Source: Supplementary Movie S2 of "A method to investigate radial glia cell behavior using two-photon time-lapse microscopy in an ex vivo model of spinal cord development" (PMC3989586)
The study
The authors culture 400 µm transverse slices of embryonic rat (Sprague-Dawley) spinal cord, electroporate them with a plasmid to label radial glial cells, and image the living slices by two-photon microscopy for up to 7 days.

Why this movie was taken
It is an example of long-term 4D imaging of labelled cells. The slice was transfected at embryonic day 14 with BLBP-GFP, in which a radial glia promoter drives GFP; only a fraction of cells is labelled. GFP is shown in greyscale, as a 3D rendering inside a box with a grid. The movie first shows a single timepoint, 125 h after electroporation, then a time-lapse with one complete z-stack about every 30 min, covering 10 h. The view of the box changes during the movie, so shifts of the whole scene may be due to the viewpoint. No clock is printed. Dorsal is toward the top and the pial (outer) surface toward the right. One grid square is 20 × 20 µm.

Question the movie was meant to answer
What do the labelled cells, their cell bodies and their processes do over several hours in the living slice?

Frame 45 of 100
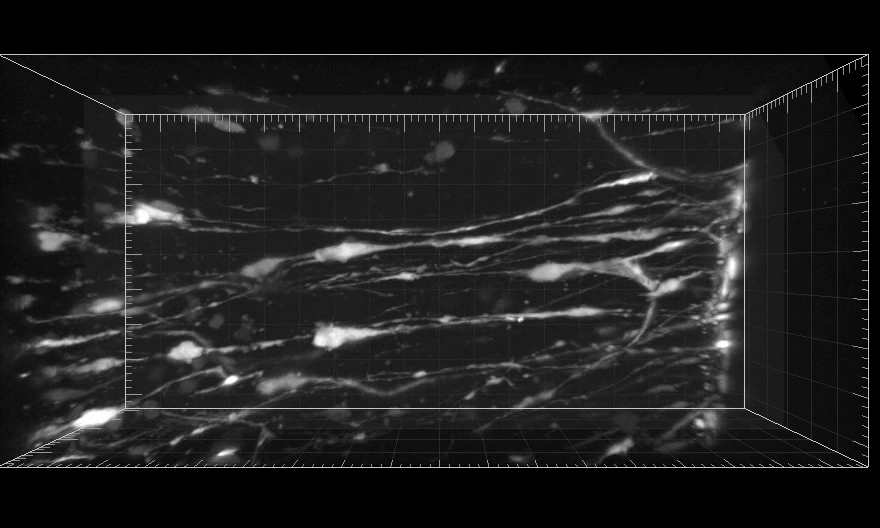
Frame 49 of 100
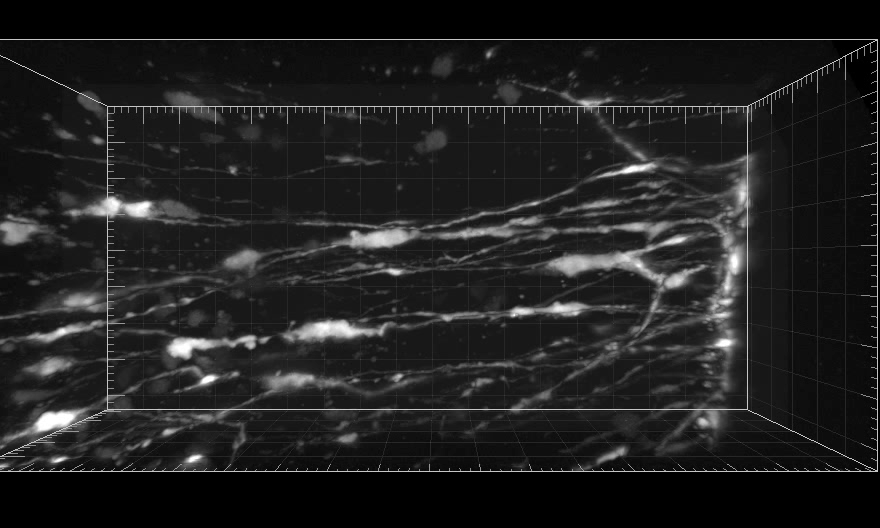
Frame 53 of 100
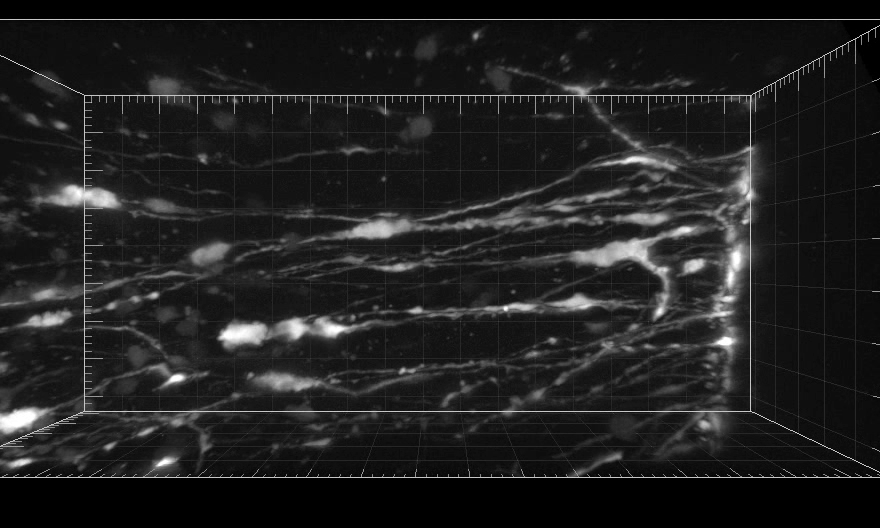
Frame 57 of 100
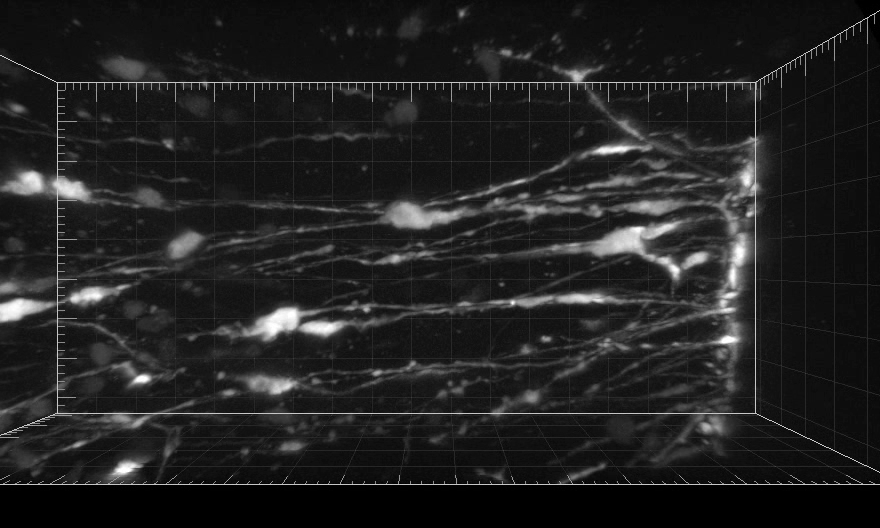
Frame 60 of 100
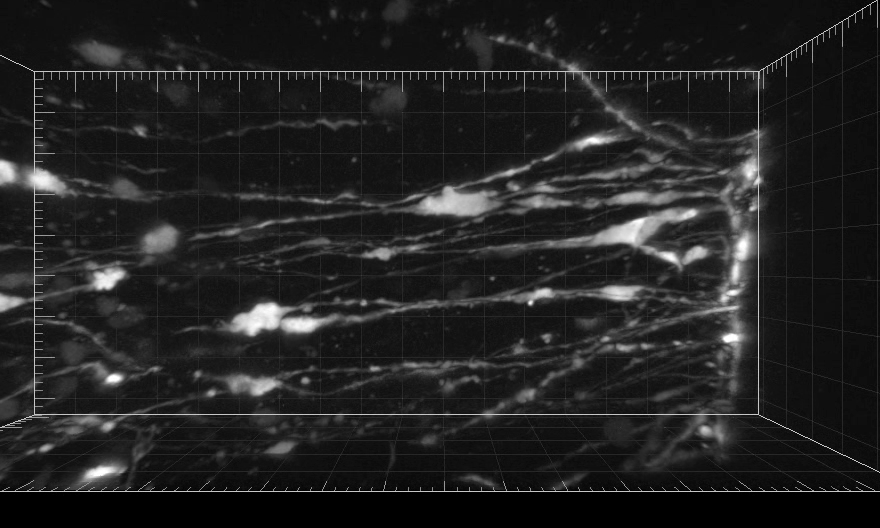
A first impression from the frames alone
The forked cell's soma moves into a pialward arm whose bright tip stays in place, and the long trailing process is kept. Seen: from the first timepoint the pialward arm ends in a bright spindle-shaped swelling, by eye about one and a half grid squares from the pial band. The soma crosses the branch point and fills the arm. The bright tip stays at about the same distance from the pia and ends as a very bright bean-shaped spot at the soma's front. The long inner process stays thick and continuous throughout, whereas the two bright central somata thin or lose their rear tails. Established: somal translocation uses an anchored leading process that shortens in front of the soma. Inference: two modes may coexist in this tissue. One is a bipolar cell sliding its soma between two persistent processes toward a fixed point. The other is a locomoting cell that carries its rear along. The first would suit a radial glial cell moving its soma outward while keeping radial contact; the second would suit a migrating young neuron or glial progenitor. The earlier notes treat all the jumps as one behaviour. The bright tip could also be a second cell that the soma runs up against.

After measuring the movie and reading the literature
A cell body slides past its fork
In a living slice of rat spinal cord, one labelled cell moves its body past the fork in its outward process and into one arm, while a bright swelling in that arm shows no net approach to the cord surface and a long process remains behind.

The strongest claim kept concerns one cell in one movie, and no marker says what that cell is or whether its swelling holds a nucleus. Within that limit the event is real, and mostly the behaviour the paper already names.

The cell lies with its soma far inside and a forked process reaching toward the pia. After removing the zoom with the 20 µm grid, the soma moves about 108 µm outward, quickly at first, then stays within about 9 µm at the fork for seven timepoints, and finally enters the upper arm. By the end the bright Y lies behind it. Meanwhile the lower arm hooks and shrinks to a stub. The finding does not mention this loss of the competing arm; branch retraction is familiar in migrating interneurons. A causal link here is untested.

The swelling in the upper arm "stays in place" only as net displacement. It starts and ends 28.7 µm from the pial band (mean 30.2, SD 4.7), but only 11 of 17 timepoints are within 5 µm of the mean, and at 2 of 17 it is gone from its place. A neighbouring spindle measured the same way moves from 39.8 to 14.8 µm, so movement would have been detected. Nor is it clearly a tip: a thin process continues toward the pia, and at the end faint soma extends beyond the bright bean.

The turning views act as a stereo test. The swelling is at nearly the depth of the fork, and the final bean is at the depth of the soma. The spindle that seems to extend the lower arm is at another depth and is separate. This favours a swelling of the same cell, without excluding a second cell.

The rear process is kept, about 4 µm wide, with smooth parallax for at least 45 µm. The contrast with other cells fails as stated: both bright cells keep rear processes, and one of three comparison cells overlaps. In Figure 3B two cells have rear processes at some times and not at others. Two modes are not shown.

The source, the nearest known work, reports somal translocation with a shortening pial process and cites this movie, without describing fork or swelling. Figure 4A shows a soma advancing along a branched process. Cortical work describes pial shortening and leading-process swellings. What is left as new is detail in one cell. I commit to ordinary somal translocation of a branched cell, about 80%. Movie S1 is static, so repetition cannot be tested.

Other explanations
1. The swelling is a second cell against which the soma stops (about 15%). For: it becomes a sharply bounded, very bright bean beside the soma, which extends past it. Against: near-equal depth and continuity with the arm before the soma arrives. Needs a nuclear stain; not possible here.
2. The apparent fixity is a zoom or view artefact (under 5%). Against: it holds after grid-based zoom removal and relative to the pial band, and the control spindle moves. Depth movement during the time-lapse cannot be measured, as the view only zooms then.
3. Two distinct modes, process-keeping and rear-carrying (about 5%). For: the forked cell's rear process is generally wider. Against: 1 of 3 comparison cells overlaps it in brightness and width, both bright cells keep rear processes, and in Figure 3B the yellow and red cells (2 cells) have rear processes at 149-152 h and not at 154 h. Four measured cells cannot show two groups.
4. The retained rear process belongs to another fibre (about 10%). Against: smooth parallax and direct continuity with the Y for at least 45 µm; beyond that the ridge may switch fibres.
5. Unhealthy beading or blebbing contributes (about 5-10%). For: brightening, beaded neighbouring fibres, a retracting arm. Against: continued directed movement. The paper's low cell death at 4-6 days is a slice average, not this cell.
Rivals 2, 4 and 5 can coexist with the main reading, so percentages need not sum to 100.

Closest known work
Nearest: PMC3989586 (source, opened): the same movie and the same mode, somal translocation with a shortening pial process. Left as new: only the detail in one cell, namely passage of the soma past a fork, the loss of the lower arm, and a swelling without net movement.
PMC3904877 (opened): terminal translocation in mouse cortex; leading process in contact with the pia shortens as the soma advances, about 4 h in controls. Same principle; cortex, neurons, no fork in the passages read.
PMC5532600 (opened): review of dilation/swelling in the proximal leading process ahead of the nucleus. Similar structure; cortical neurons; no pial-distance measurement in the passages read.
PMC7642122 (opened): interneurons retract leading-process branches and move the soma in the selected direction, with a swelling. Similar branch choice; different cell type.
PMC11790904 (opened): leading-process extension drives somal translocation; mechanism only.
PMC7892903 (opened): review of delamination and mitotic somal translocation; no division seen here.
PMC7467727 (abstract only): outer radial glia morphology and migration.

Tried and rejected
Frame-to-frame intensity registration gave no output; replaced by grid fitting. Maximum-inscribed-circle soma centre jumped between soma and fork web; replaced by an opening centroid, which still merges soma and web in frames 47-51. Grid fits at frames 75-76 were poor as the view rotates; not used. A two-group split in rear-process retention was sought in 4 cells and not found. Lower-branch parallax (score 0.69) and tail parallax beyond x=432 were not relied on. Eight literature searches found no report of this exact fork passage in spinal cord; they cover titles and abstracts of openly licensed papers only, so absence is weak evidence.

